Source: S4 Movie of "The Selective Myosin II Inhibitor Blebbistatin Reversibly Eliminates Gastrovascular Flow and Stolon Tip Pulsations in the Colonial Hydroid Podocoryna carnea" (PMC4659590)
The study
The authors grow colonies of one laboratory strain (P3) on glass cover slips. The colonies advance over the surface by stolons, tubes made of two tissue layers around a fluid-filled lumen. They film stolon tips in a flow-through chamber before, during and after adding drugs that act on the actin-myosin machinery.

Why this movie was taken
It follows one stolon tip treated with latrunculin B (5 µM), which sequesters G actin and prevents F actin assembly. By the general protocol the tip is first filmed in DMSO control seawater for 60-90 min, then in latrunculin for 9 min, then in control seawater again. Single panel, unlabelled (no fluorescent marker), differential interference contrast, 400X. Printed labels include "Prior to Latrunculin" (first frame) and "Post Latrunculin" (last frame). The caption gives a 4 s frame interval and a clock in hours:minutes; the clock may jump or restart between sections, and its units are uncertain. Scale bar 20 µm.

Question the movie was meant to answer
Do the position, shape or movements of the stolon tip change with latrunculin, and if so how and when?

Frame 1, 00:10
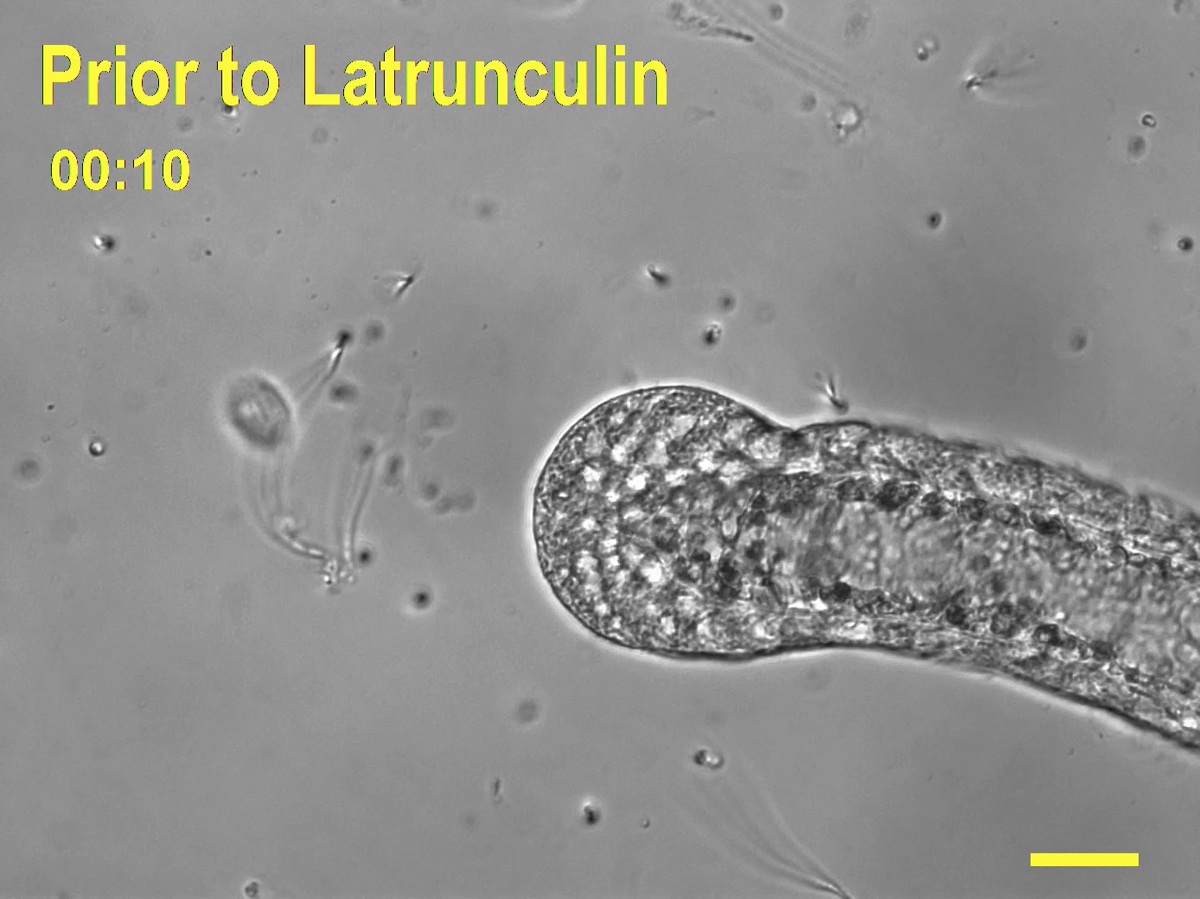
The growing end of a Podocoryna stolon is a closed tube of two epithelia, with outer ectoderm and inner endoderm around a gastrovascular lumen that carries fluid and particles through the colony. In hydroid stolons generally, the tip advances in pulses: it extends, partly retracts and gains a little ground each cycle, while older regions are held by a secreted chitinous perisarc. Epithelial cells carry contractile actin-myosin processes and a cortical actin network, so shape changes at the tip probably depend on both, with lumen pressure as another possible driver. Latrunculin will test the actin contribution by sequestering G actin, so that filaments lost to turnover cannot be replaced.

Here, before the drug, the tip is intact and distended. Its apex forms a smooth, rounded dome about 50 µm across, filled by closely packed cells with clear, vacuole-like spaces, and it narrows at a shallow neck into the shaft. The lumen is open in the shaft but ends roughly 45-50 µm behind the apex, where cells laden with dark granules, probably endoderm, close it off and continue back along both walls. The lumen's contents look grainy, consistent with suspended particles. A single frame cannot show whether the tip is extending or retracting, so this is the positional baseline.

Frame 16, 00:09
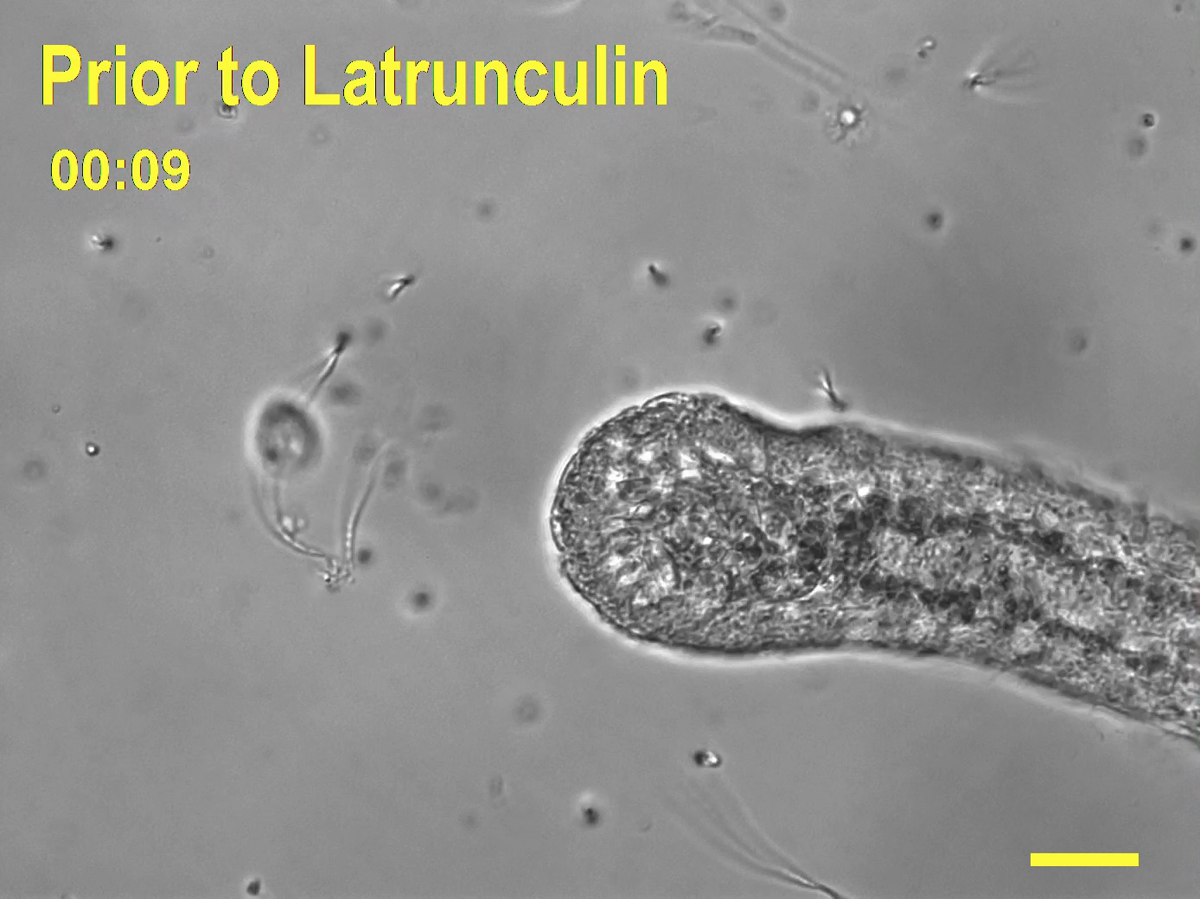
The untreated tip goes through a small retraction while its lumen empties and narrows, consistent with the withdrawal half of the normal pulsation cycle. Over about a minute, if the 4 s interval holds and the clock is counting down to drug addition, the apex first stays nearly still and then draws back about 3 µm. The dome remains close to 50 µm wide. The lumen's blind end retreats further, to roughly 60 µm behind the apex, as granule-laden, probably endodermal, cells crowd into the space.

The smooth apex becomes finely scalloped and the clear spaces shrink or elongate, suggesting that the wall loses tension and its cells bunch up; a slight focal shift may exaggerate this change in texture. Either gastrovascular fluid leaves and the wall recoils, or actomyosin contraction squeezes the lumen shut. The movie cannot yet separate these, but it gives the control rhythm against which to judge latrunculin.

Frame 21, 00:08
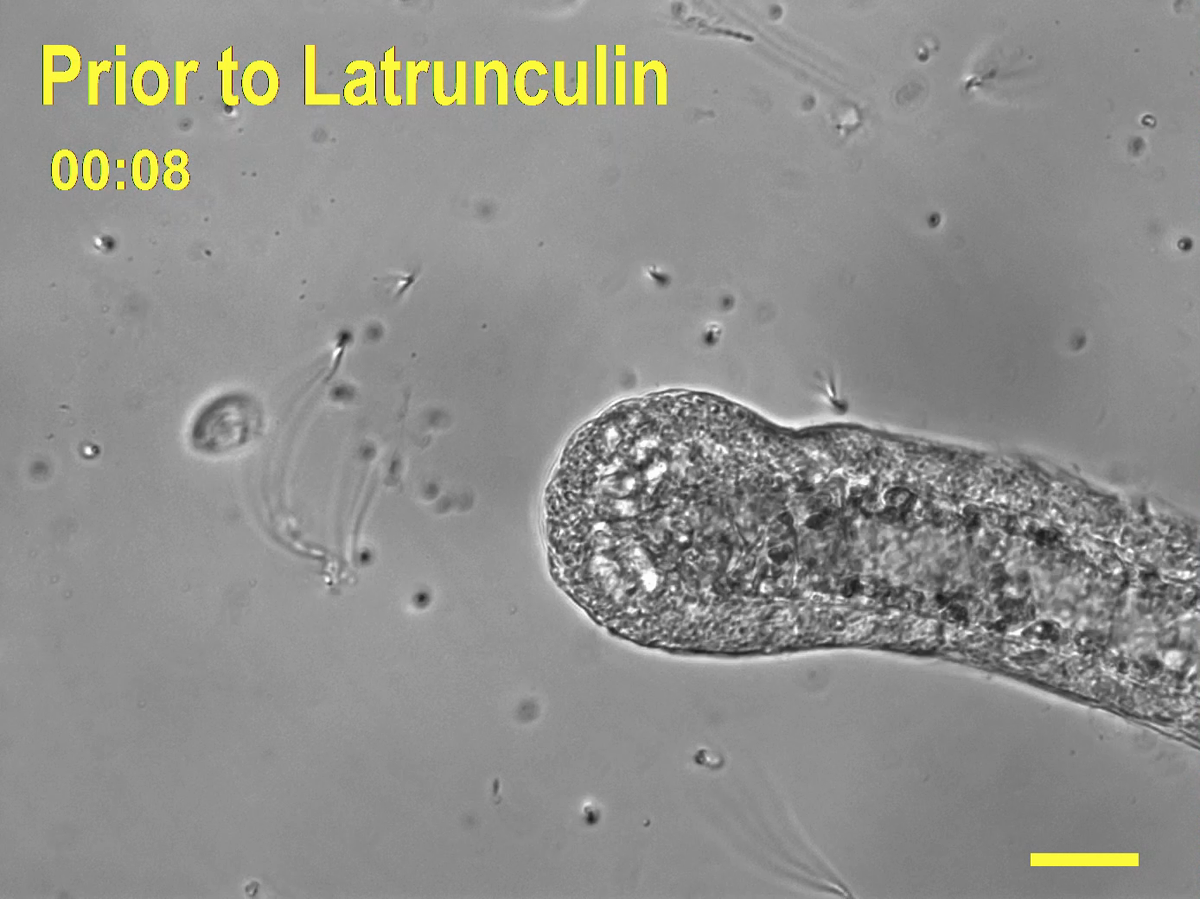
The tip turns from retraction to a small re-extension as its lumen refills, supporting the idea that these are two halves of one pulsation cycle. Within about 20 s at the nominal frame interval, the apex creeps forward steadily and ends 1-1.5 µm ahead of its last position, recovering part of the roughly 3 µm it lost. The lumen widens and its blind end moves back toward the apex, to about 50 µm behind it. The granule-laden, probably endodermal, cells that had crowded the lumen now line its walls as separate cells.

Returning gastrovascular fluid could be spreading the wall, or the endodermal cells could be relaxing or actively drawing apart; their timing here does not show which leads. The focus shifted strongly mid-interval, so the smoother outline and rounder clear spaces are weak evidence for restored wall tension, and the earlier scalloping may also have been largely focal.

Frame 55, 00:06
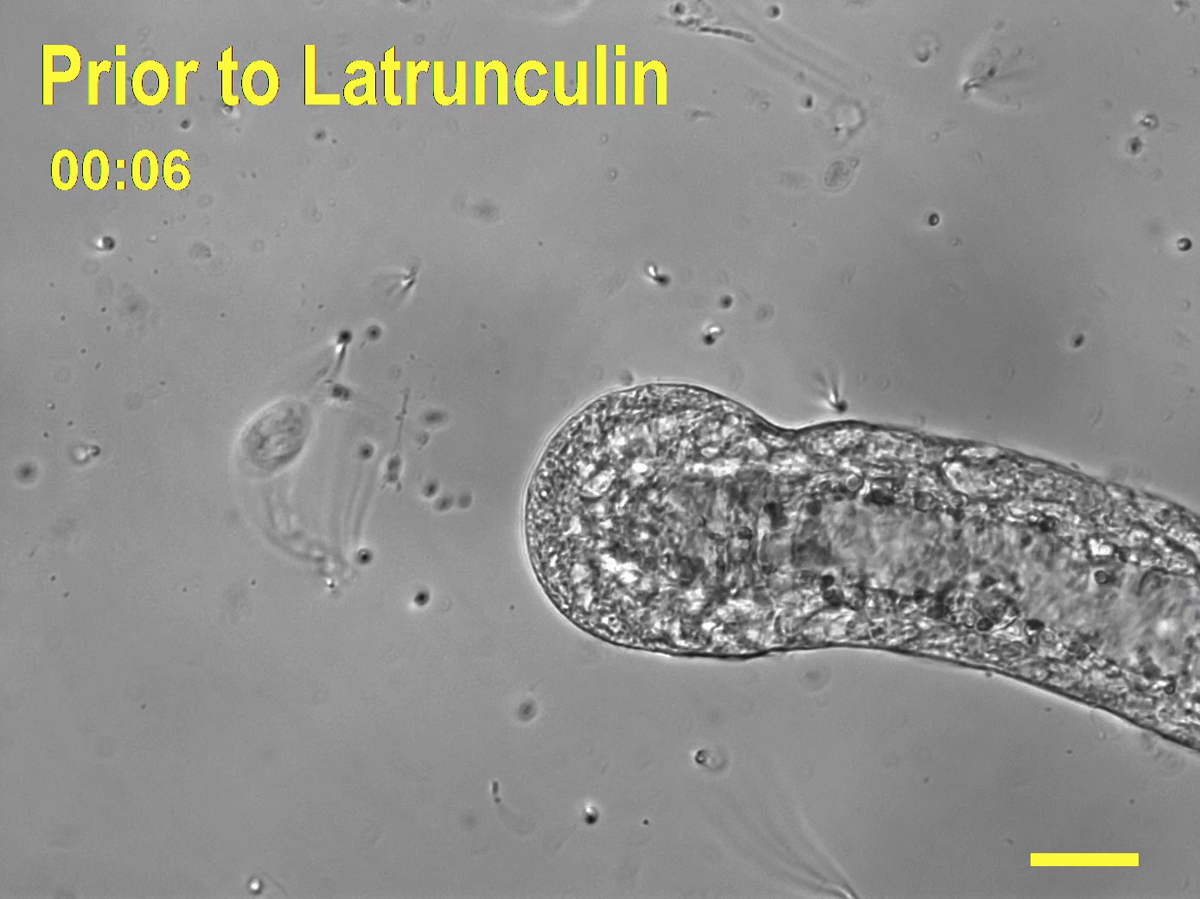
The tip completes a full lumen cycle, and the apex gains ground even while its lumen is shut. The lumen opens a little, then closes over roughly 45 s (nominal frame interval) as the granule-laden, probably endodermal, cells converge into a central core. It stays shut for about as long, then reopens within roughly 20 s. Reopening shows first in the older shaft, as expected if fluid arrives from the colony. The shaft's outer width changes much less than the lumen, so the walls thicken inward, perhaps because the perisarc restrains the outside.

The apex ends about 4 µm further forward, beyond its first position, and roughly half of that gain accumulates while the nearby lumen narrows or is closed. This weakens my earlier pairing of emptying with retraction and filling with extension: local lumen filling cannot be the sole driver. Active shape change by tip cells, probably involving actin, or pressure passed through the tissue could push the apex forward. Sharper vacuoles at the end may be partly focal.

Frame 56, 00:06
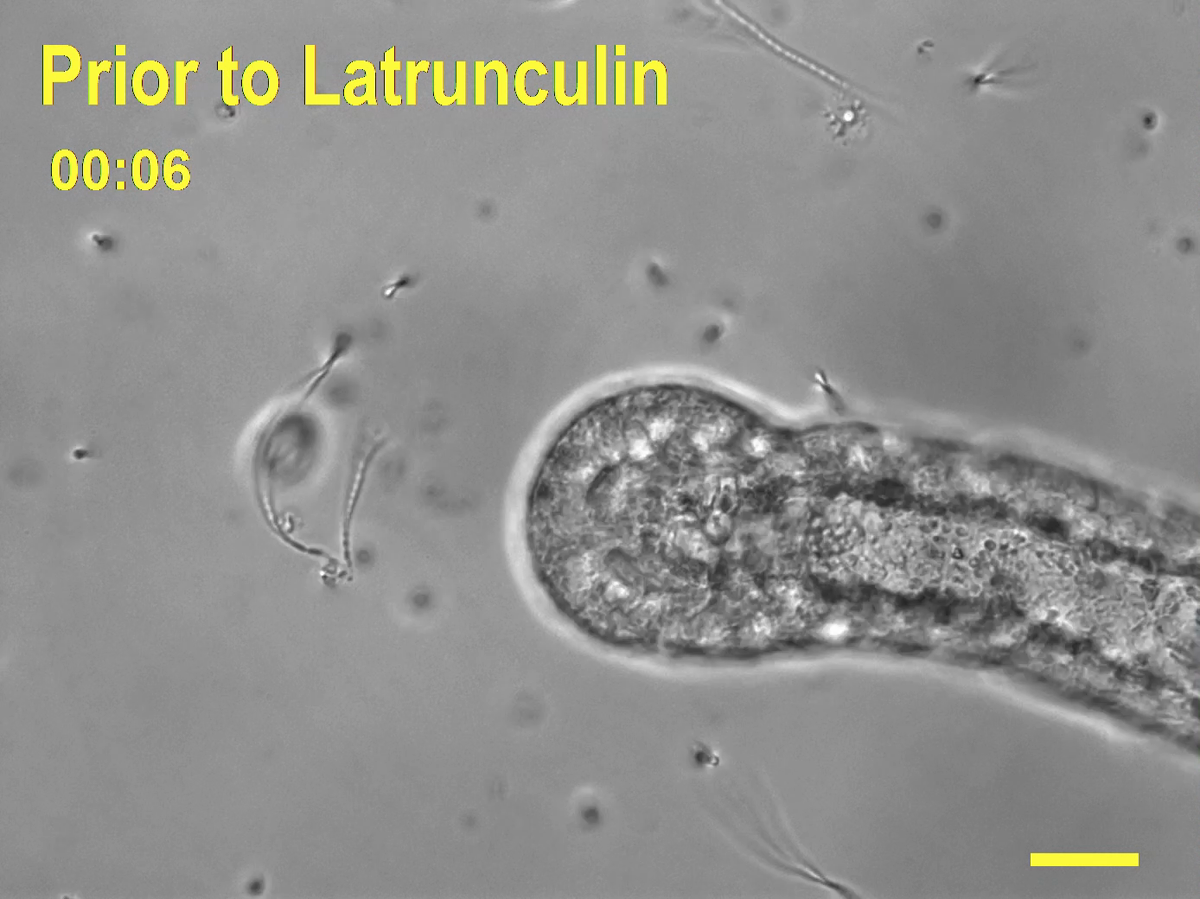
The untreated tip holds its position and shape here: the apex stays within about 0.5 µm of its last place, the dome is still about 50 µm wide, and the neck is unchanged. The lumen remains open, ending roughly 50 µm behind the apex, with the dark, granule-laden cells lining both walls. Only one frame interval has passed, about 4 s, so this stillness says little about the rhythm.

A large focal shift accounts for most of the internal difference. It blurs the clear vacuole-like spaces and reveals a cobbled layer of bodies about 1-2 µm across in the lumen, either suspended gastrovascular particles or the bumpy apical surface of the endoderm seen face-on. Because the cell texture changed this much without the outline moving, scalloping and vacuole shape can be compared only between views at the same focal level. Apex position and lumen opening are safer measures for judging latrunculin.

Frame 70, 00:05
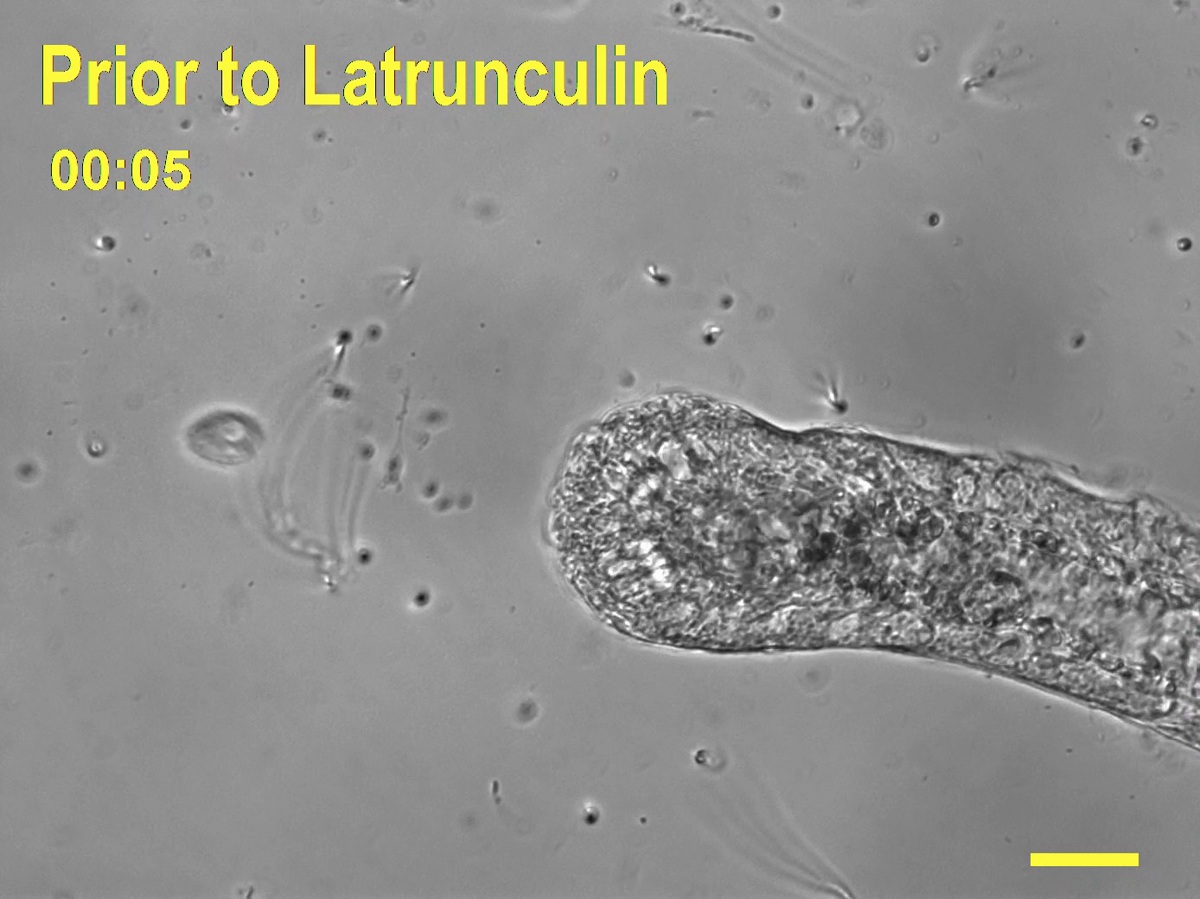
The untreated tip goes through a fuller retraction. It first holds still with its lumen open, then recoils by 5-6 µm, about 4 µm of it within some 12 s (nominal interval), and stays near that position. The dome narrows only slightly, to about 48 µm, and the shaft's outer width barely changes. Granule-laden, probably endodermal, cells crowd the core 45-70 µm behind the apex, while the lumen further back in the shaft stays pale and open.

The recoil thus begins about 40-50 s after the shaft lumen has reopened, and closure is limited to the part nearest the tip. The endodermal cells there could be pushed together as the tip shortens, or could contract and expel the fluid themselves; whether contraction or falling local pressure comes first is still open.

At closely matched focus, the apex changes from smooth to scalloped and its rounded clear spaces become radial streaks, probably because cells bunch as the wall shortens. This retraction gives back more than the previous gain, so latrunculin's effect must exceed about 6 µm of normal oscillation or alter its rhythm.

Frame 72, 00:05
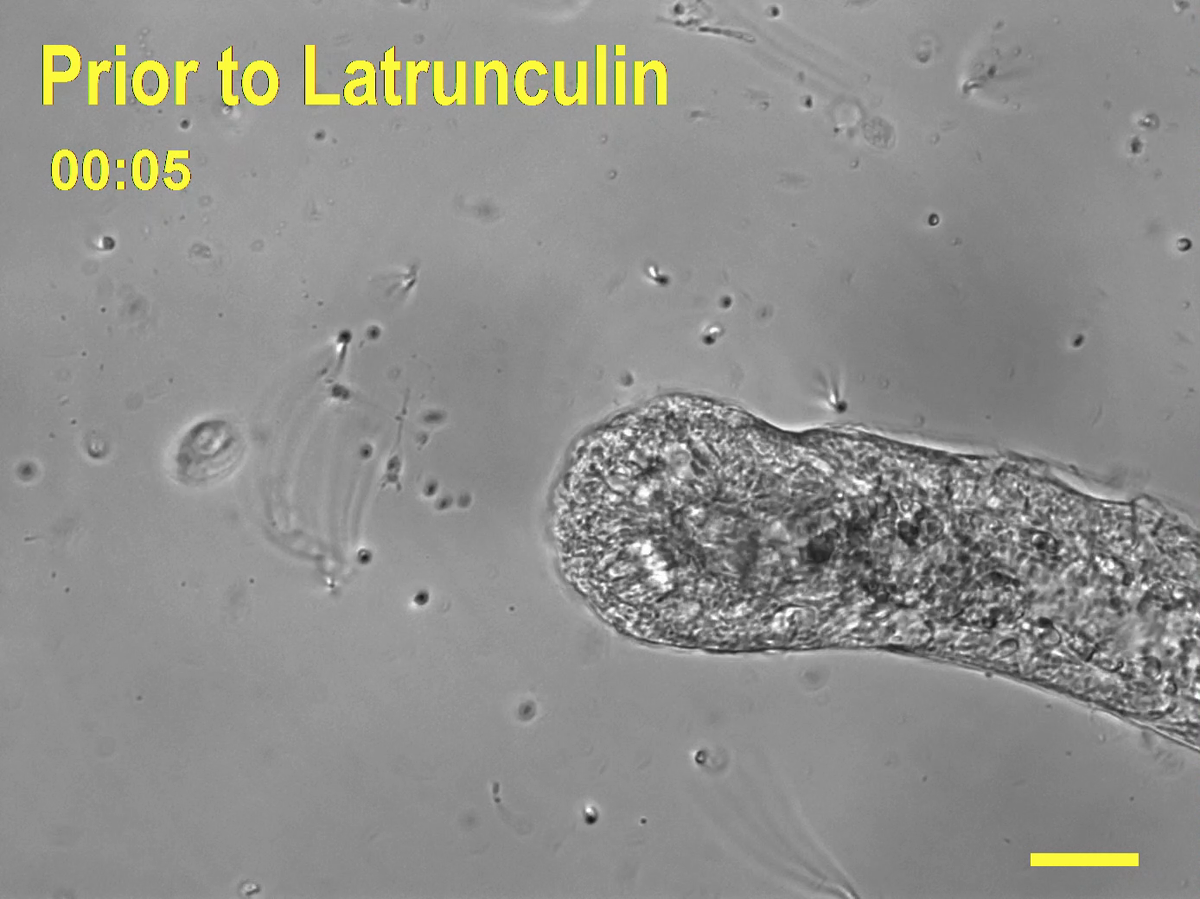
The untreated tip pauses in its retracted state. The apex stays within about 1 µm of its last position, the dome keeps its width, and the neck stays put, so the fast withdrawal has ended and re-extension has not yet begun. This suggests that shortening and relengthening are separate phases with a brief hold between them, during which the forces on the wall are roughly balanced.

Along one side of the older shaft, a clearer gap now separates the tissue from a thin outer line. This line is probably the perisarc, from which the living tube may have pulled slightly inward, although a focal difference could add to the gap.

At another focal level during the pause, a pale channel between dark-cell bands appears from about 60 µm behind the apex. The lumen is therefore not sealed even near the tip: the granule-laden cells crowd the plane in focus, but fluid probably still occupies the shaft above or below them.

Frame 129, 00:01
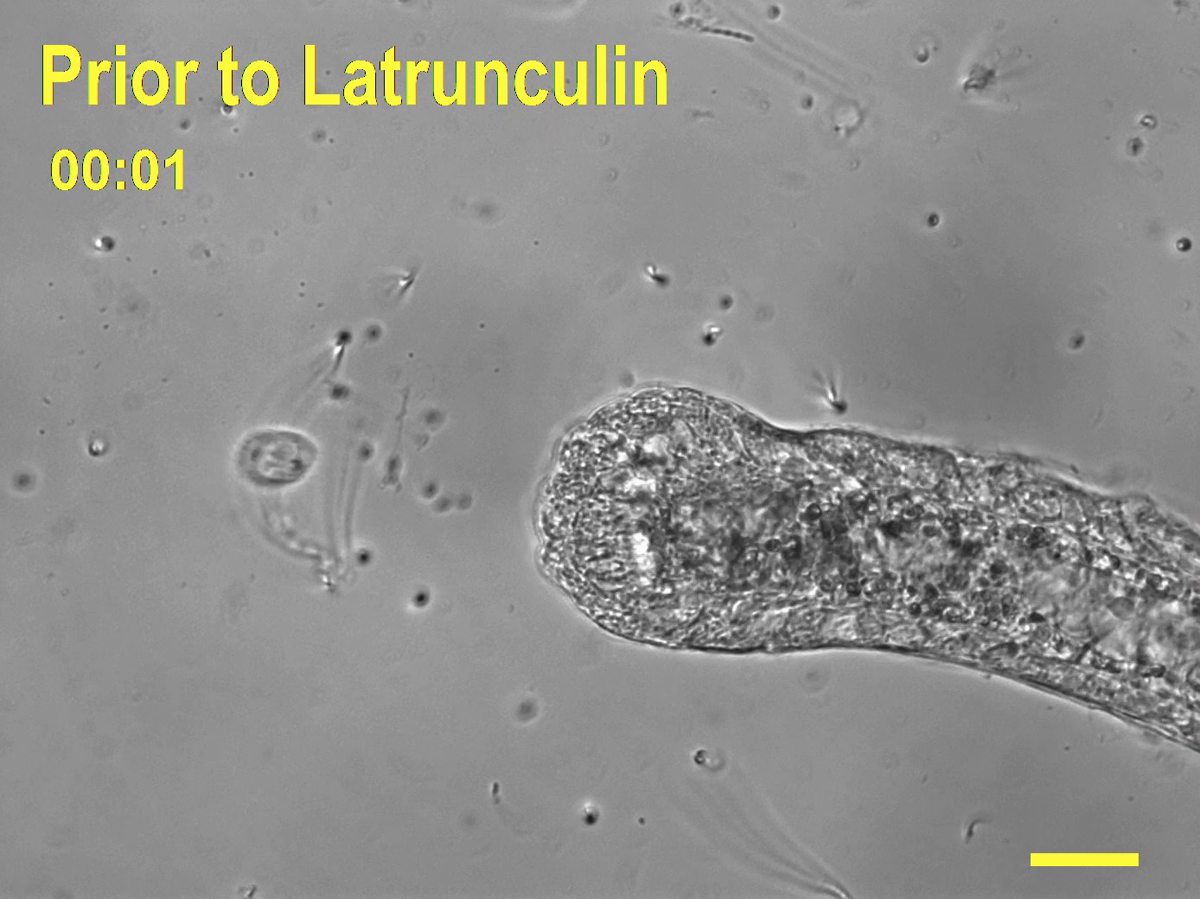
The untreated tip completes a full extension-retraction cycle. After the pause, the apex advances about 8 µm in roughly 150 s (nominal interval), in two phases. The first 5 µm come within about 50 s, while a pale lumen widens again behind the tip and the dome's edge becomes smooth. The shaft lumen then closes within about 20 s as granule-laden, probably endodermal, cells gather into a narrow core reaching to about 20 µm behind the apex. The apex still creeps forward another 3 µm while the lumen is shut, and the dome swells from about 48 to 51 µm.

The shaft lumen then reopens widely. About 30-40 s later the apex recoils by some 5 µm, most of it within about 15 s, and its edge is again scalloped and its clear spaces streaked. It ends about 3 µm ahead of its starting point.

This recoil starts nearly 4 min after the last one, each time following a lumen opening, so tip and lumen appear to share one rhythm with a fixed order. Filling could drive the fast part of extension, but the slow creep needs another cause: inward thickening of the shaft wall may displace tissue forward, or the dome cells may actively spread. Latrunculin must be judged against swings of about 8 µm.

